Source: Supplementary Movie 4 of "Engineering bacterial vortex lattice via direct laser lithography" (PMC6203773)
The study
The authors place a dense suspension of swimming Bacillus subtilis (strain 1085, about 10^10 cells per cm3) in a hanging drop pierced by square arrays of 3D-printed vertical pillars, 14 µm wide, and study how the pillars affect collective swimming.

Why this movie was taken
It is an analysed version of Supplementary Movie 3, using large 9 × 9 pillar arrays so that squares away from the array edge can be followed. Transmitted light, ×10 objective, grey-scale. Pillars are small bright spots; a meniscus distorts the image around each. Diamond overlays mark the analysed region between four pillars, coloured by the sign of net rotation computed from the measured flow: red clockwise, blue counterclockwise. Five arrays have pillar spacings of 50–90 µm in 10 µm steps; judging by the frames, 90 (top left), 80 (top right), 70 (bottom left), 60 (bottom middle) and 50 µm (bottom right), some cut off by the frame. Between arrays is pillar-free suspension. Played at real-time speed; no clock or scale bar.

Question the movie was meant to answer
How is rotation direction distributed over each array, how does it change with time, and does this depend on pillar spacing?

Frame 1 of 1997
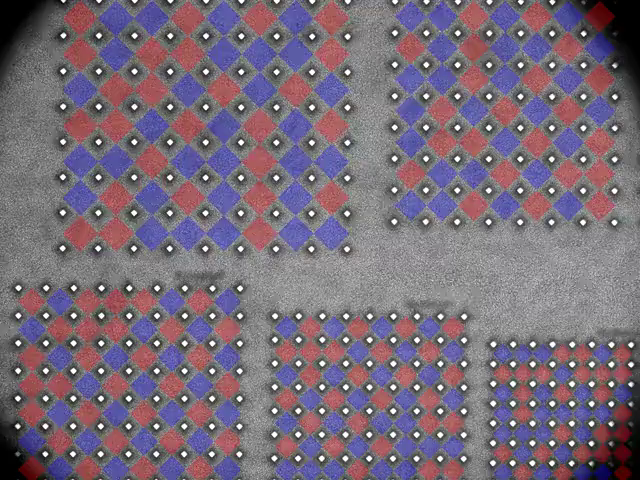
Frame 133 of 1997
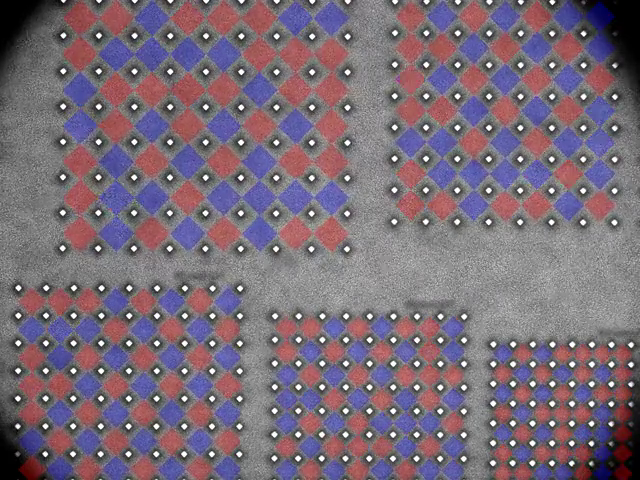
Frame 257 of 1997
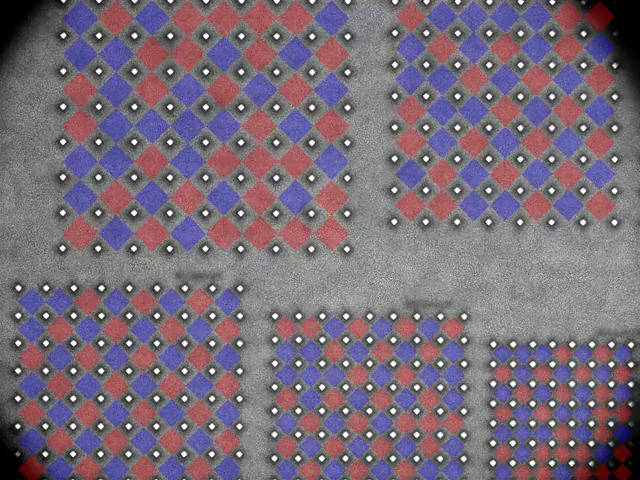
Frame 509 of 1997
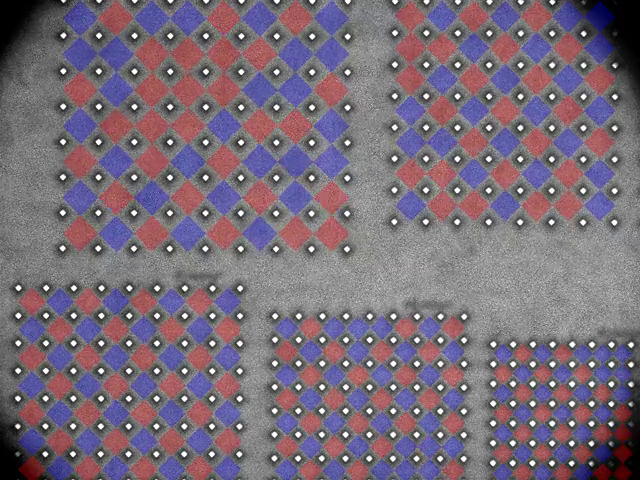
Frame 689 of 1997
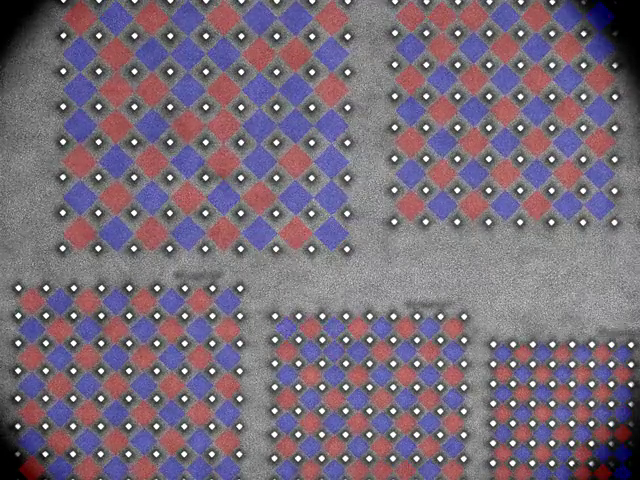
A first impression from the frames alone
Order is lost in two different ways: fast flicker in small squares, slow loss of phase in large ones. Measured over the movie, favoured-phase occupancy is 97, 93, 89, 83 and 75% at 70, 60, 80, 50 and 90 µm, whereas the share changing sense per four frames is 2, 3, 5, 13 and 8%. The ranking swaps: 50 µm changes sense most often yet keeps its phase better than 90 µm. A single stability measure peaked at the natural swirl size would not give that. Inference: small gaps hold weak swirls whose sign flickers around a remembered sense, while large gaps hold stronger swirls that wander or settle in the wrong sense for longer.

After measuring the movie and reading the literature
Wrong-way swirls last longer in wider pillar squares
In both the tightest and the widest pillar grids bacterial swirls often turn the wrong way, and in the tight grid they recover about twice as fast, a difference the source paper already plots without discussing it.

What came out against or could not be tested comes first. The cause was not tested: there is one 9x9 array per spacing and no flow data at full resolution. The claimed swap in ranking is not established.

Dense swimming bacteria between pillars form a checkerboard of counter-rotating swirls. The first reader saw that the tightest array (50 µm) changes sense most often, yet spends more time in its favoured sense than the widest (90 µm), and proposed two kinds of disorder.

The raw numbers are right. Many 50 µm sign changes come from dim and edge squares. In 16 matched bulk squares per array the swap keeps its direction, and does so in 3 of 3 thirds of the movie, but every confidence interval includes zero. It vanishes in another selection, reverses after removing one-sample changes, and is absent in whole arrays of the independent 4x4 movie, though the single centre squares there agree with it.

One difference is solid within this recording: 16 of 16 bulk squares at 50 µm recover faster than the median square at 90 µm (mean fault 0.30 s against 0.59 s). The 4x4 movie shows the same order, from few faults. Removing one-sample changes shrinks the gap but leaves it (0.18 s). Scaled by their means, the fault distributions were not distinguished, one of the reader's own refutation tests, though modest differences would be missed. No array lost its majority phase, so "loss of phase" is wrong.

Flow measured from Movie 3 shows a very weak swirl at 50 µm, rotation relative to its fluctuation greatest at 70 µm and low at both ends, and slower fluctuations in large squares. A correlated-noise model with those graded properties gives the flip rates and mean faults, but misses the one-sample share at 80 and 90 µm and needs longer correlation times than measured. My flow at 50 µm is below its noise. The paper's Supplementary Fig. 13 also shows opposite trends with neighbour number at 50 and 90 µm, which favours some real difference in kind. I therefore prefer one graded process, at 60%, without excluding two.

The source paper already plots the solid part: Fig. 3c gives unfavourable times, by eye, of about 0.3 s and 0.55 s. It sets 50 and 90 µm aside as unstable arrays outside its model and does not discuss their contrast. What is left is a remark on plotted data, of low interest.

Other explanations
1. Two distinct ways of losing order (the reader's claim), about 25%. For: fault durations differ in 16 of 16 squares; strengths differ about twelvefold; the swap keeps its direction in 3 of 3 thirds; opposite trends with neighbour number at 50 and 90 µm in Supplementary Fig. 13. Against: same scaled shape and similar relative depth of wrong-sense episodes; no loss of majority phase; swap absent in Movie 2 whole arrays.
2. Measurement noise and dim or edge squares supply much of the 50 µm flicker. Can hold together with either reading; about 60% for a large share of one-sample faults. For: flip falls from 0.128 to 0.060-0.074 with selection and by more than half again with the filter. Against: 55% one-sample faults persist in the 13 bright squares; the authors' full-resolution analysis also finds short persistence at 50 µm. Not separable with this file.
3. Neighbours going wrong together at 90 µm, about 10% as main cause: neighbour fault correlation 0.15 at 90, 0.17 at 80, 0.10 at 50 µm, so not special to 90 µm.
4. Overlay or video artefact, under 5%: three uncoloured frames only; Movie 3 matches at a constant offset of one frame in the 8 frames that could be compared.

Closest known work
Nearest: PMC6203773 (opened), the source: same recording, same quantity, Fig. 3c and Supplementary Fig. 13. Left as new: only the remark that 50 and 90 µm differ in recovery time while their bulk occupancy is similar, and that scaled fault shapes were not distinguished.
PMC11929451 (opened by passages): isolated cylindrical wells; steady swirl gives way to periodic reversals as radius grows. Same: size-driven loss of a fixed sense. Differs: isolated wells, no neighbour-imposed sense, no small-size flicker in the passages read.
PMC4742889 and PMC8463610 (not opened, titles and abstract openings only): vortex lattices in active-fluid models.
Reinken 2020 (Commun. Phys.) and Wioland 2016 (Nat. Phys.) were not found by the search and not read; leads only.

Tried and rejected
Loss of phase at 90 µm: rejected, majority phase never changes and the long-lag sign correlation (0.39) is what occupancy alone predicts (2 x 0.814 - 1, squared). Different shape of fault distribution: not found after scaling; intervals are wide, so a modest difference is not excluded. The swap as a firm result: not accepted, although its direction holds in 3 of 3 thirds. My earlier statement that faults could be treated as independent (KS p about 1e-14) is replaced by tests over squares. Uncoloured frames as splices: only three. Strength at 50 µm as hard evidence: held back, sign agreement 0.81.

